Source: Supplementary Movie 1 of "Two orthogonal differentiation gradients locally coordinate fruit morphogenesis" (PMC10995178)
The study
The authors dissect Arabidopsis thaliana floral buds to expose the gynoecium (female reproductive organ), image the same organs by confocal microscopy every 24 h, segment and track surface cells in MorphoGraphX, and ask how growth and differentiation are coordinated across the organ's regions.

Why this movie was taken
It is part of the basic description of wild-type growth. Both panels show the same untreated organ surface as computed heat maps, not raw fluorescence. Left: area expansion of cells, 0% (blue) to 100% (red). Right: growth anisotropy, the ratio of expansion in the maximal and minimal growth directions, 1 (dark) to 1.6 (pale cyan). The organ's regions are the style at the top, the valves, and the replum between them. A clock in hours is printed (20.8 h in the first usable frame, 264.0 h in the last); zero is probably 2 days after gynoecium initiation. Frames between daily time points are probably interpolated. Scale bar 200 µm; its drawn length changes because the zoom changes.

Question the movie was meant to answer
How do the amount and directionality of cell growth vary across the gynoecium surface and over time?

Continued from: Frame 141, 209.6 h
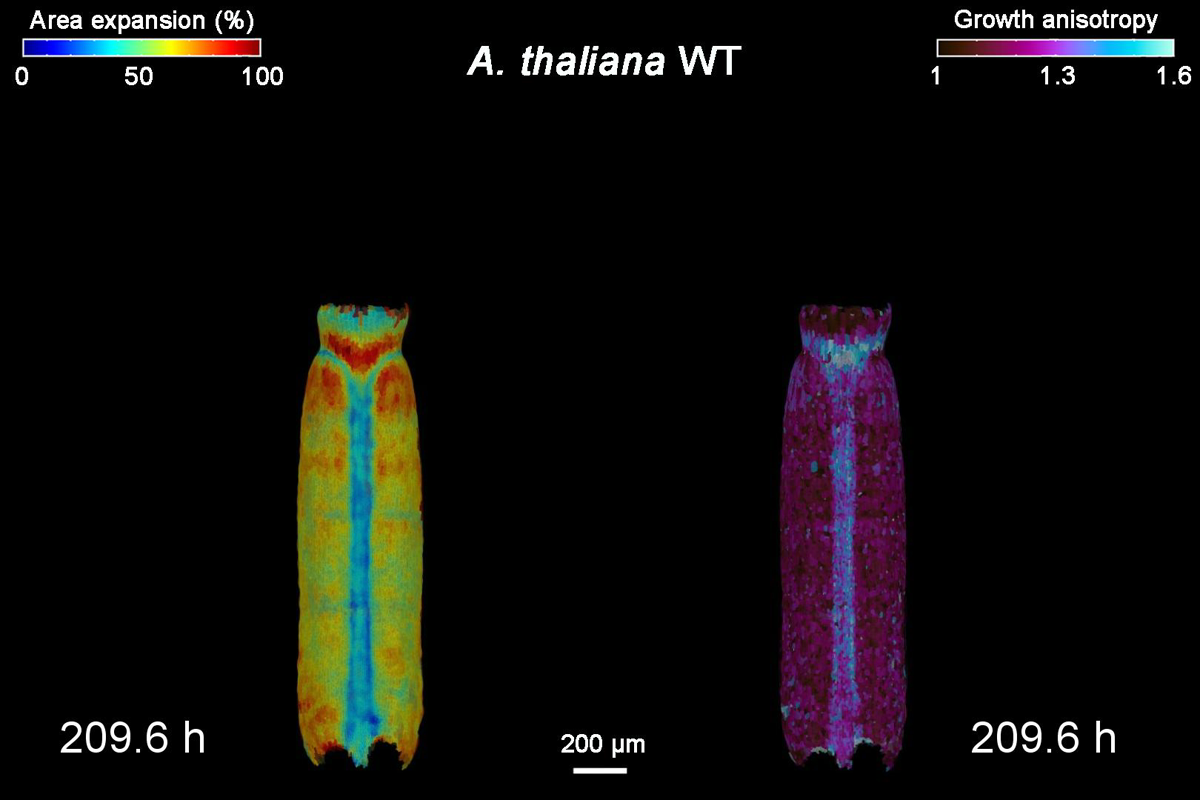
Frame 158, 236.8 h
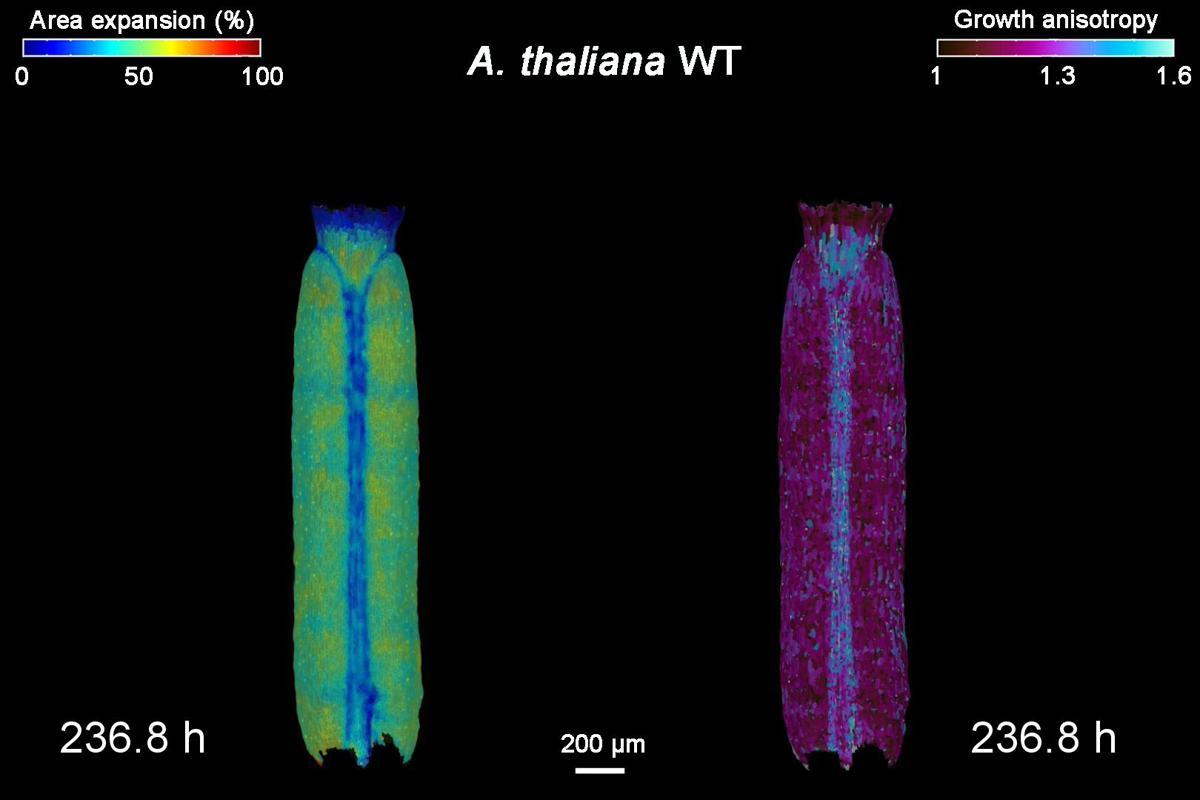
Area growth is slowing across the whole gynoecium, and the upper style is nearing arrest. Its cells fall to about 1–20% area expansion, whereas the basal wedge above the replum still grows by about 45–55%, with anisotropy mostly near 1.35–1.4. Both style zones slow, but the apex stays ahead, supporting tip-first maturation; stiffening walls are a plausible cause.

In the ovary, widening fades while elongation continues. Valve cells drop to about 43–52% area expansion and their fast upper patches fade, yet their anisotropy rises slightly, to about 1.1–1.3. The companion map of this organ shows why: valve widening falls from about 19% to 11% per day, while lengthwise growth stays near 32%. The replum falls to about 20–30%, with anisotropy near 1.3–1.4; it lengthens by about 30% with almost no widening. Valve growth is therefore becoming more directional as its amount declines, so circumferential yielding is probably being restricted first. The organ agrees, lengthening from about 1,720 to 2,260 µm but widening only from 470 to 515 µm.

The slow arch between valve and style persists. Daily sampling and interpolation hide when the decline began.

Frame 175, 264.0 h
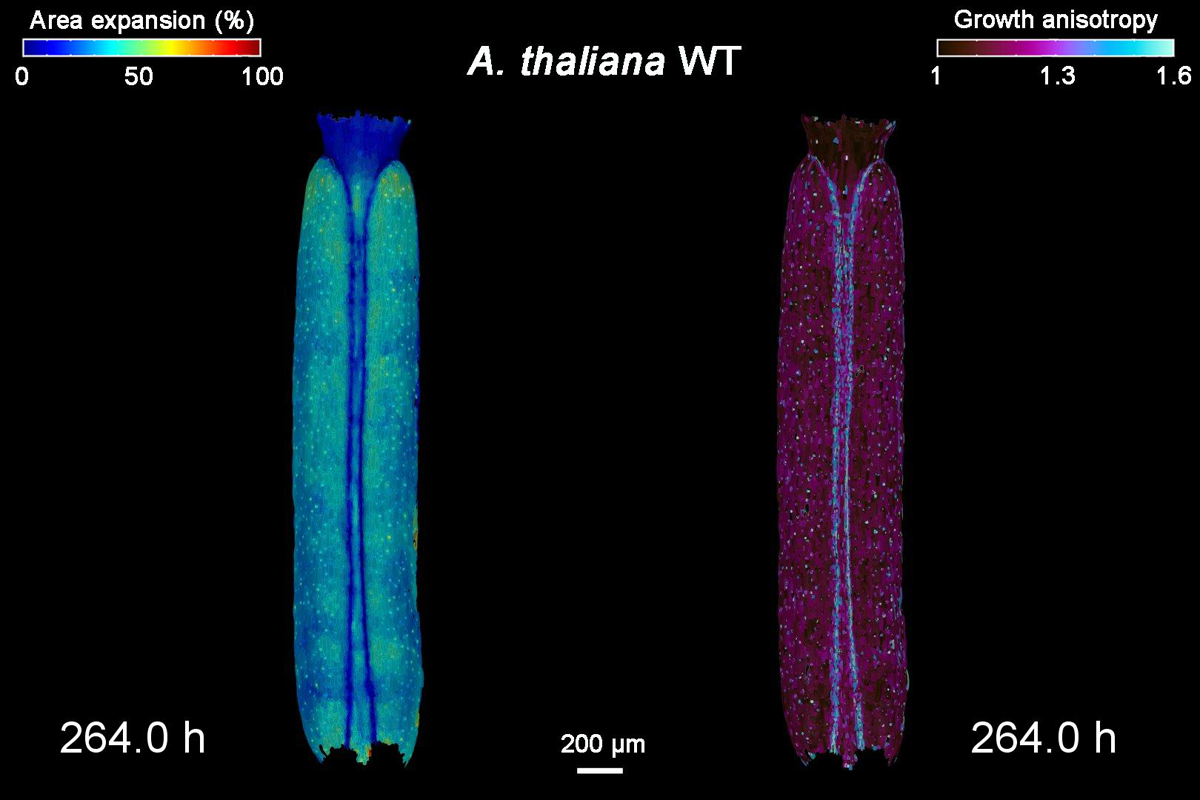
Style growth nearly stops while the ovary keeps elongating more slowly, and the valve margins become distinct. The basal wedge fades after about 240 h; most style cells now expand only about 5–20% and almost isotropically, completing the tip-first slowdown. Valve cells fall to about 25–45%, with anisotropy near 1.1–1.25. Elongation itself now slows: in the companion map of this organ, lengthwise growth drops from about 32% to 24% per day in valve and replum alike. The organ lengthens from about 2,260 to 2,840 µm but widens only to about 560 µm.

Over the same period, the slow median strip resolves into two narrow files flanking faster cells. The files expand roughly 10–20% with anisotropy near 1.35–1.6, while the cells between reach about 20–35% less directionally. The files join the arches over the valve shoulders, supporting valve-margin identity; they lengthen with their neighbours in the companion map, without measurable widening, and may narrow slightly. My earlier replum values therefore probably mixed replum and margin cells.

Scattered small valve cells expand faster than their neighbours, often with high anisotropy. They are probably developing stomata, since wild-type replum lacks stomata (PMC3486860) and the companion division map shows scattered small valve cells still dividing; no identity marker confirms this.

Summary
The Arabidopsis gynoecium builds its shape by giving each region its own amount and direction of wall expansion, because its cells cannot migrate. At 20.8 h it was a primordium about 85 µm across, whose flank cells at least doubled in area with strong lengthwise anisotropy, while rim cells grew less. Between about 48 and 88 h, the valve cells shifted towards more even expansion, while the median strip, including the replum, grew less but remained more directional. The presumptive style grew fast and directionally until about 118 h, then fast but more evenly. After 144 h its upper cells slowed, while a basal wedge kept growing through about 237 h and faded after about 240 h. Ovary growth dipped near 118 h, mainly in length, partly recovered by 149 h, then declined steadily. That decline was first mainly a loss of valve widening, while lengthening held at about 32–36% per day until 240 h; lengthening then slowed too. By 264 h the organ was about 2,840 µm long and 560 µm wide, its style almost static, with two slow, anisotropic files marking probable valve margins.

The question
The movie answers the question clearly for regional amounts and degree of anisotropy, but only partly for direction. Fast, anisotropic growth across most of the flank (20.8 h) gives way to regional patterns (57.6 h). Valve cells then expand substantially and nearly evenly, while the median strip expands less but more directionally (118.4 and 209.6 h). The style changes from fast, anisotropic growth (118.4 h) to a slow, even apex above a fast, anisotropic base (209.6 h), then nearly stops (264.0 h). Growth axes are not drawn here, but the study's companion map of the same organ (Supplementary Movie 3) shows that the dominant direction is lengthwise. Saturated early scales, daily sampling with interpolation between, and a single visible organ face limit rates, onset times and generality.

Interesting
First, valve and replum match in lengthening while differing in widening: in the companion map both lengthen by nearly 50% per day at 88 h and about 32% at 237 h, but the replum hardly widens. I am confident of the match, not its cause. Attachment may enforce it, or shared axial signals may set it. Mechanically separating the tissues would test this.

Second, the probable valve-margin files at 264.0 h have low area expansion and high anisotropy. They lengthen about 24%, like their neighbours; at 13–15% area growth they would narrow by about 8%. Neighbours may stretch them lengthwise or squeeze them sideways. The pattern is clear; the narrowing is uncertain because the companion scale stops at zero and curvature could contribute. Three-dimensional segmentation, ablation and *ind* or *shp1 shp2* mutants would help.

Third, the ovary's growth dip near 118 h and recovery by 149 h could be a developmental transition, or a response to dissection and imaging. A companion *crc-1 spt-12* gynoecium also slows around 96–120 h on its own clock and recovers by 144 h, at a larger size, which makes a handling response worth excluding; how the two clocks align is unknown. I have low confidence in a developmental cause. Replicates started at different stages would separate these: a developmental dip should follow stage, a handling response time since dissection.

